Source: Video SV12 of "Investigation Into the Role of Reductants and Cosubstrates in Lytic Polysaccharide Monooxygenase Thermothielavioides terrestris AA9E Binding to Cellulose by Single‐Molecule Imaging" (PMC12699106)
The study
The authors use TIRF microscopy to watch single molecules of a fungal copper enzyme, TtAA9E, on purified algal (Cladophora) cellulose fibrils on a coverslip, varying reductant, oxygen scavenger and copper. There are no cells.

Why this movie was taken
It is the PCA/PCD oxygen-scavenging buffer, pH 7.5, with 1 mM ascorbic acid. This buffer removes oxygen without making hydrogen peroxide. Companion movies show it without ascorbic acid, and a glucose oxidase/catalase buffer with and without it. White spots are Cy5-labelled TtAA9E (637 nm excitation); the cellulose itself is unlabelled. Single grey panel. Camera integration was 1 s; related stacks are stated as 1 frame per second, so 302 frames would be about 5 min. No clock or scale bar; the paper's figure fields are 31.8 µm wide, but whether this frame matches is unsure.

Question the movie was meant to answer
How does TtAA9E bind to cellulose in this buffer when ascorbic acid is present?

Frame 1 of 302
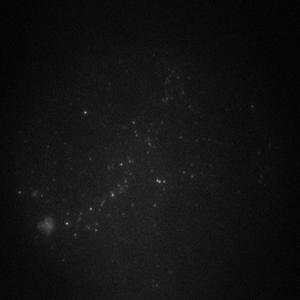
TtAA9E is a fungal enzyme that uses a single copper ion, held on a flat face, to cut cellulose chains oxidatively at the crystal surface. In the established LPMO cycle, a reductant such as ascorbic acid converts Cu(II) to Cu(I), which then reacts with hydrogen peroxide or oxygen; in a related fungal LPMO, reduction also strengthens cellulose binding, even without oxygen (PMC5798298). Here ascorbic acid should favour the reduced enzyme, while PCA/PCD consumes oxygen without making peroxide, so cosubstrate is probably scarce and cutting limited. The movie asks how the enzyme binds, and for how long, in that condition.

Cy5-labelled enzyme is already on the surface, at low density. Many molecules sit as separate spots, and a string of them forms an oblique line through the close-up. Companion recordings show this same field with enzyme coating a branched fibril network, and the line lies on its main bundle, so most of these molecules are probably on cellulose; those off the network may be stuck to glass. Brighter spots may hold several enzymes or dyes, and the large diffuse patch, at the end of the bundle, is probably an enzyme aggregate or a cellulose clump. With 1 s integration, enzyme must stay nearly still to form a sharp spot; freely diffusing molecules blur into background. One frame cannot yet separate brief binding from long residence, or show whether any cellulose is being cut.

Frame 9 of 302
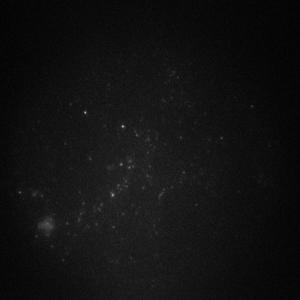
TtAA9E is exchanging on the cellulose within seconds, while some molecules stay put. Along the oblique line, one bright molecule appears, holds its place for a few frames and is gone by frame 8, while others light up nearby on the same axis. Repeated arrivals along one path strengthen the earlier view that an unlabelled fibril lies there. A short second row, roughly parallel to it, has also become visible and may mark another fibril.

Other signals endure: a bright spot midway along the line, one just above it and the isolated spot further up all persist, so binding lifetimes look mixed. The close group beside the line fades within the first few frames, and the spot next to the diffuse patch drops sharply at the end. Such losses could be unbinding, photobleaching or blinking, whereas new spots probably report fresh binding, though dye recovery could mimic it. No molecule clearly slides along the fibril, and cutting remains undetectable here.

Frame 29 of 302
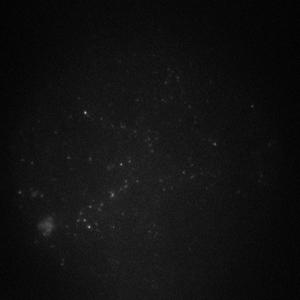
TtAA9E keeps exchanging on the cellulose without clear net gain or loss, as expected if arrivals roughly balance unbinding and bleaching. Along the oblique line, different positions light up in turn, and by frames 19 to 22 they trace an almost continuous track before it thins again. This repeated occupancy strengthens the case for a fibril with many binding sites.

Residence times remain mixed. The bright molecule above the line at frame 9 is already gone at frame 10, a stay of about a second, and another near the second row stands out only in frame 19. Near the line's lower end, a new spot appears by frame 12 and stays in place through frame 29, roughly 17 s if frames are 1 s apart. Its peak at frame 19 could be a second enzyme binding within the same unresolved spot, or dye fluctuation. The isolated spot above the line also endures; it sits on a fibril outlined by enzyme in companion recordings, so cellulose is a likelier support than bare glass. Long stays would fit tight binding by reduced enzyme, though this movie alone cannot credit ascorbic acid.

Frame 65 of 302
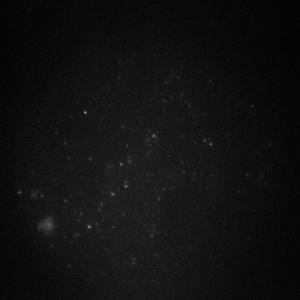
TtAA9E is now separating into two populations: a few molecules that hold one site for tens of seconds, and many that come and go. The spot near the line's lower end is still in place at frame 65, about 53 s after it appeared if frames are 1 s apart. It stays lit at a steady level in every frame, so one long-bound molecule is more likely than repeated rebinding. The midway and isolated upper spots also stay lit throughout, but the midway spot lies just off the fibril network seen in companion recordings, so it may be stuck to glass. Cy5 can evidently survive this long here, so many brief losses are more likely unbinding than bleaching, with blinking still possible.

Along the fibril, the brightest stretch changes from the middle to lower down, then higher up, with no consistent direction, which favours independent binding over sliding. The elongated signal at frame 35 is probably neighbouring enzymes. The lower-end spot brightens around frame 58 and then returns to its earlier level within about 3 s, as a brief second arrival or dye fluctuation would do. A loose group beyond the line's upper end keeps relighting, probably on more cellulose.

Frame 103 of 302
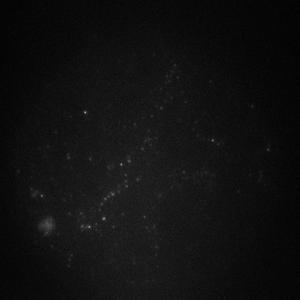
TtAA9E keeps sampling the cellulose by short visits, and these visits now reveal more of the unlabelled network. To the right of the main line, one molecule lights up at frame 68, is brightest at 71 and 72 and is gone by 74, about 6 s at 1 frame per second, while fainter molecules light up along a row leading away from it, probably another fibril. By frame 103 the lower main line is a nearly continuous, bent chain of enzymes, and sparse spots extend toward the loose upper group. That group may therefore lie on the same bundle, or on aligned fibrils, rather than on separate cellulose.

The lower-end spot flares and elongates from frame 68 to 71, as a second enzyme landing beside it would do, then returns to its earlier level by 72. It is still present about 91 s after first appearing, as are the midway and isolated upper spots. Continued arrivals imply that labelled enzyme and open sites are not exhausted; denser decoration at frame 103 could be chance fluctuation.

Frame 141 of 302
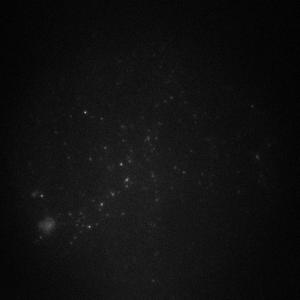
TtAA9E now shows an intermediate stay between brief visits and near-permanent residence. A bright molecule above the main line lands at frame 111, holds a steady level and is gone after 131, about 21 s at 1 frame per second. Since neighbouring long-lived spots kept glowing, unbinding is a plausible reading, though one molecule's loss could still be bleaching.

That molecule landed on a faint row of visits seen at frame 109, leading away from the isolated upper spot, and its site glows weakly again at frame 141. The isolated spot therefore probably sits on another fibril. It drops by about a quarter from frames 110 to 120 and then recovers, and the midway spot steps up by about a quarter from frame 135. These steps suggest a second dye, a dye changing state or, for the midway gain, another arrival, so neither spot can be assumed to be a single enzyme.

On the main fibril, a mid-lower site stays occupied throughout, while nearby sites fill and empty. Such uneven occupancy could reflect tighter sites or several exposed chains within a bundle. The lower-end spot also remains, whereas the loose upper group has thinned by frame 141, perhaps by chance.

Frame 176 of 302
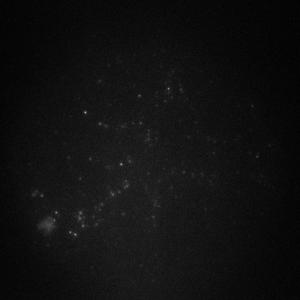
TtAA9E keeps redistributing among sites, and even long-held positions now turn over. Both bright spots on the lower main line at frame 141 have lost their strong signal by frame 147: one dims to a faint remnant, the other gives way to molecules at neighbouring positions. The long-lived lower-end spot falls in one step after frame 146, about 135 s after it appeared at 1 frame per second, by release or bleaching of what was probably one enzyme. The isolated upper and midway spots persist. A new molecule near the fibril's lower tip is absent at frame 159 but holds from 164 to 176, at least 12 s.

Visits build up a row from near the isolated spot toward the upper bundle, nearly continuous by frame 176, which strengthens the case for another fibril there. On the right-hand row, two bright molecules appear at frame 152 and are gone by 154. The loose upper group relights as a line at frame 170, so its earlier thinning was probably chance. Binding therefore continues nearly three minutes in, though cutting remains untested.

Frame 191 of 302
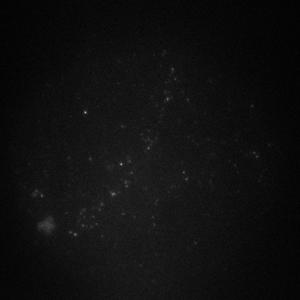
TtAA9E continues to bind briefly at changing sites while a few positions stay occupied, so the mixed behaviour persists past three minutes. The row running from near the isolated spot toward the upper bundle, nearly continuous at frame 176, thins to faint remnants by frame 191. Meanwhile a molecule lands near that row's bundle end at frame 184 and remains through 191. Enzymes there, on the lower line and in the upper group now trace one broken oblique path, strengthening the idea of one long bundle or aligned fibrils.

Just below the main line, a bright molecule holds from frame 184 to 187, a visit of about 4 s at 1 frame per second. By contrast, the lower-tip molecule has now held for at least 27 s without a dark frame, and the mid-lower, midway and isolated sites remain occupied. This contrast fits differences in site affinity or enzyme state, such as copper loading or reduction, but the movie cannot distinguish these, and repeated rebinding could also sustain the mid-lower site.

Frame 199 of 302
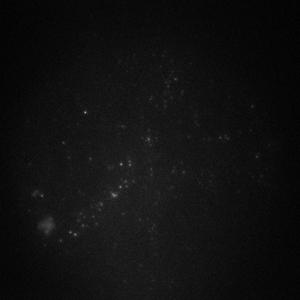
TtAA9E makes many visits lasting only a second or two, which this closer sampling now resolves, while its long-held sites stay filled. Between the main line and the right-hand pair, one molecule stands out only at frame 196, a stay under about 3 s at 1 frame per second. The lower of that pair is gone by frame 192. In the upper group, a molecule bright from 191 to 195 dims at 196 and is lost by 198.

At frame 195, faint molecules light up together along a column running down from the cluster above the main line, probably another unlabelled fibril meeting the bundle; it then thins. A second enzyme settles beside the midway site by 196 and stays through 199. The mid-lower site brightens and broadens at 199, as an extra arrival would do. The lower-tip molecule has now held for about 35 s, or been replaced unseen. Positions fill and empty without stepwise movement, again favouring exchange with solution over sliding.

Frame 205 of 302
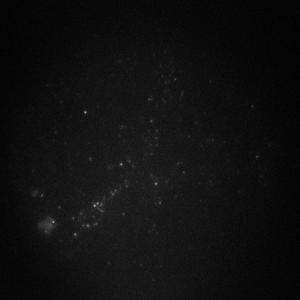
TtAA9E redistributes along the cellulose within these few seconds while its longest-held sites stay filled. The mid-lower site, broad and bright through frame 200, weakens by 202, so the extra enzyme there probably left or bleached. Just down the fibril, several molecules gather from 202 and form a bright cluster by 205. Because the mid-lower site remains faintly occupied and the new positions light up separately, fresh binding explains this better than sliding.

The cluster above the main line loses its bright centre by 201, then visits spread along a column beside and below it through 205. This recurrence strengthens the case for a fibril there. Farther down the same path, one molecule stays from 202 to 205 and another stands out only at 205.

Sharp spots also appear on the diffuse patch by 204, which slightly favours a cellulose clump that enzyme can bind, though blinking within an aggregate is possible. The lower-tip molecule has now held for about 41 s at 1 frame per second, while its neighbour is lost by 202.

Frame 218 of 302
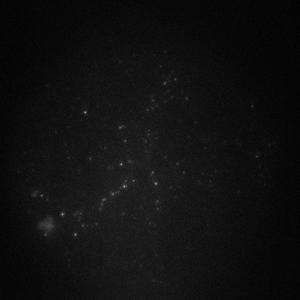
TtAA9E empties one stretch of the main fibril and fills another within about 13 s at 1 frame per second, through fast local turnover. The cluster bright at frame 205 breaks up by 207 and its site is nearly dark by 218, while sites farther up the fibril brighten at 209, fade and brighten again by 216. Because those upper sites were already faintly occupied at 205, this is more likely independent unbinding and rebinding than enzyme moving upward.

Visits remain short elsewhere. A molecule beside the line is seen at 209 and 211 and gone by 214; another above the line is bright only at 214. On the right-hand column, the molecule seen since 202 leaves or bleaches after 206, about 5 s, but the one that landed higher up at 205 holds through 218, at least 13 s. The lower-tip molecule has held for about 54 s. The diffuse patch keeps its haze while sharp spots come and go, so its identity stays open. A new molecule beside it at 218 and a relit upper row show that binding continues.

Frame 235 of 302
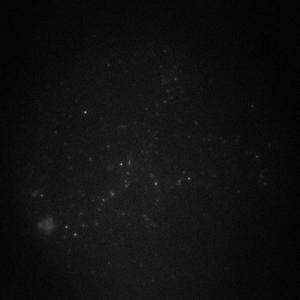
TtAA9E continues its mix of short visits and long stays nearly four minutes in. The molecule that landed beside the diffuse patch leaves or bleaches by frame 224, within about 6 s at 1 frame per second. A different site nearer the lower tip fills by 232 and holds through 235. On the main fibril, the upper sites bright at 218 weaken by 224, while a lower site brightens at 227 to 229 and fades by 232, again fitting independent exchange.

Enzymes also outline neighbouring cellulose: a short elongated signal persists from 221 to 227 on the row leading from the isolated spot, probably unresolved neighbours on one fibril. Visits dot the lower right-hand column at 224, then thin by 227, and a group gathers farther right by 232.

Against this turnover, the column molecule has held for about 30 s and the lower-tip one for about 71 s, neither with a dark frame. The fibril site beside the midway spot, weakly lit before, doubles in brightness at 227, as an extra enzyme landing there would do, and then fluctuates downward by 235. This arrival is therefore brief or unsteady rather than a clear new long stay.

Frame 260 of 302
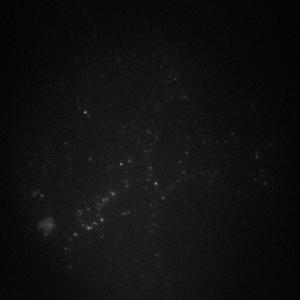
TtAA9E still finds open sites on the cellulose after more than four minutes, and its visits now draw the fibrils more completely. On the lower main line, one molecule lands by frame 253, brightens to a peak at 256 and 257 and still holds at 260 at a lower level, as others settle beside it and leave a dense hooked chain. The hook could be a bent fibril or two that meet. A row to the right lights up at 247 and thins by 256. By 260, faint enzymes trace a curve from the column molecule toward the right-hand row, probably another fibril joining there.

Above the column molecule, a neighbour lands by 241 and holds about 10 s. Below it, one molecule appears at 255 and 256 and another slightly farther along only at 260; the dark frames between them favour separate binding over a short hop. A companion beside the isolated spot, lit from about 249 to 259, strengthens the case for cellulose there.

The column and lower-tip molecules have now held about 55 and 96 s at 1 frame per second. The molecule near the lower tip and the bright one on the right-hand row are lost by 239.

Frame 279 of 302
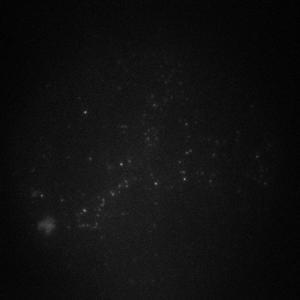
TtAA9E clears the outer end of the main fibril while still binding elsewhere, so its losses are local. Outlying spots at the lower tip are gone by frame 263. A bright site at the end of the hooked chain, already held before frame 260, lasts until 272 and is lost by 273, a stay of about 20 s. The long-held lower-tip molecule falls in one step after 262 and has therefore probably ended, after about 99 s at 1 frame per second, by release or bleaching.

Enzymes then outline a short row meeting the main line at an angle by 276 to 279, which favours crossing or branching fibrils at the hook. A new molecule lands just above it at 279. The row to the right flares at 263 and fades within seconds, and a molecule below the diffuse patch holds only from 271 to 273. The curve toward the right-hand row has mostly emptied, though a fresh molecule appears there at 279.

The midway pair, the isolated spot and the column molecule persist, the last now for about 74 s. Long stays and brief visits thus still coexist.

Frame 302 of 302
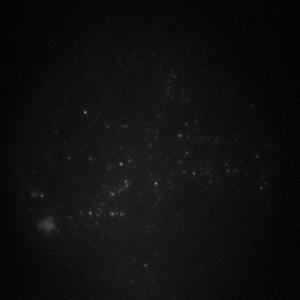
TtAA9E ends the movie still exchanging with cellulose, with no obvious collapse in binding. The short angled row at the hook largely empties by frame 287. The molecule just above it, present since 279, doubles in brightness and elongates at 284 and 285, the brightest spot of the movie, as a second enzyme landing beside it would do. At 286 two separate spots are lit; the first is gone by 288, and the neighbouring position, dark at 287 and 288, is held from 289 to 302, about 14 s. Both being lit at once argues against a single enzyme hopping across. On the row to the right, one molecule is brightest at 297 and 298 and weakens by 302, when neighbouring sites fill. Fresh enzymes also bind on the right-hand fibrils, while the bright molecule there at 283 is gone by 284.

The isolated spot, midway pair and column molecule outlast this turnover, the last after about 97 s. In this buffer with ascorbic acid, binding is therefore heterogeneous: frequent visits of seconds alongside stays of tens of seconds or longer. Reduced enzyme or tighter sites could underlie the long stays, but the movie cannot credit ascorbic acid: without it in the same buffer, companion recordings show this same network more densely decorated, though their enzyme exposure may differ. No stepwise sliding or fibril cutting can be established here.

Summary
TtAA9E binds unlabelled cellulose through its copper-bearing face. In the known LPMO cycle, ascorbic acid reduces the copper, and oxygen or peroxide then supports cutting. PCA/PCD should leave cosubstrate scarce. All times assume 1 frame per second. Enzyme already decorated an oblique line at frame 1, and over about 5 min its visits traced a branched network; companion recordings of the same field show that network coated with enzyme, and about four in five spots here lie on it. Many visits were brief: of about 365 clear landings, more than half lasted 3 s or less and about one in six lasted 10 s or more. The longest that both began and ended were a lower-end spot for about 135 s (frames 12 to 146) and a lower-tip molecule for about 99 s (164 to 262). A column molecule landed at 205 and was still bound at 302. The isolated and midway spots were lit in every frame. Fibril stretches emptied and refilled locally, as at frames 205 to 218 and 260 to 302, while occupancy of the network stayed steady. Neither sliding nor cutting was established.

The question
Partly answered. With ascorbic acid in this buffer, TtAA9E binds reversibly and heterogeneously, mixing visits of seconds with stays of tens of seconds to minutes. Frames 191 to 205 show the fast exchange best. Frames 205, 235 and 302 share the column molecule, showing a long stay on a fibril. Frame 302 shows that enzyme still decorates the fibrils at the end. Ascorbic acid did not visibly increase binding: in two companions labelled as the same buffer without it, the same network carries several times more spots, roughly 2.5-fold at the start of one and over 6-fold in the other. That is opposite to bulk anaerobic results for another fungal LPMO, where ascorbate raised binding about threefold (PMC5798298). It cannot be read as inhibition, because enzyme dose, exposure time and recording order are unknown, one companion fills up as it plays, and this file's identity is not fully certain. Protocatechuic acid is itself a weak electron donor for some fungal LPMOs (PMC5007705), so the companions may not be free of reductant. Bleaching, blinking and crowding limit the lifetimes, and neither copper state nor oxygen level is visible.

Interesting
First, a mid-lower site on the main fibril stays lit in every frame while neighbours turn over, though its brightness fluctuates. It could be a surface defect, or several chains in a bundle. I am moderately confident that it is a preferred site. Mapping landings over longer recordings, then imaging the same fibrils by AFM, would test this.

Second, the isolated and midway spots last about 5 min, far beyond most visits, but they are probably different things. The isolated spot sits on a fibril and changes brightness in steps, so it may hold more than one dye. The midway spot lies just off the network, and in one companion without ascorbic acid a spot lands at the same place and stays, so enzyme stuck to glass is likeliest. Cellulose-free controls, a copper-free enzyme and washout with unlabelled enzyme would help separate these.

Third, neighbouring sites sometimes fill within seconds, as in the cluster at frame 205 and the row right of the main line at frame 302. Cooperative binding or short hops could do this, but clear landings near one another are no more frequent within a few seconds than at longer delays, so chance on a dense bundle is likelier. Faint landings were not tested; faster imaging with more events would settle it.

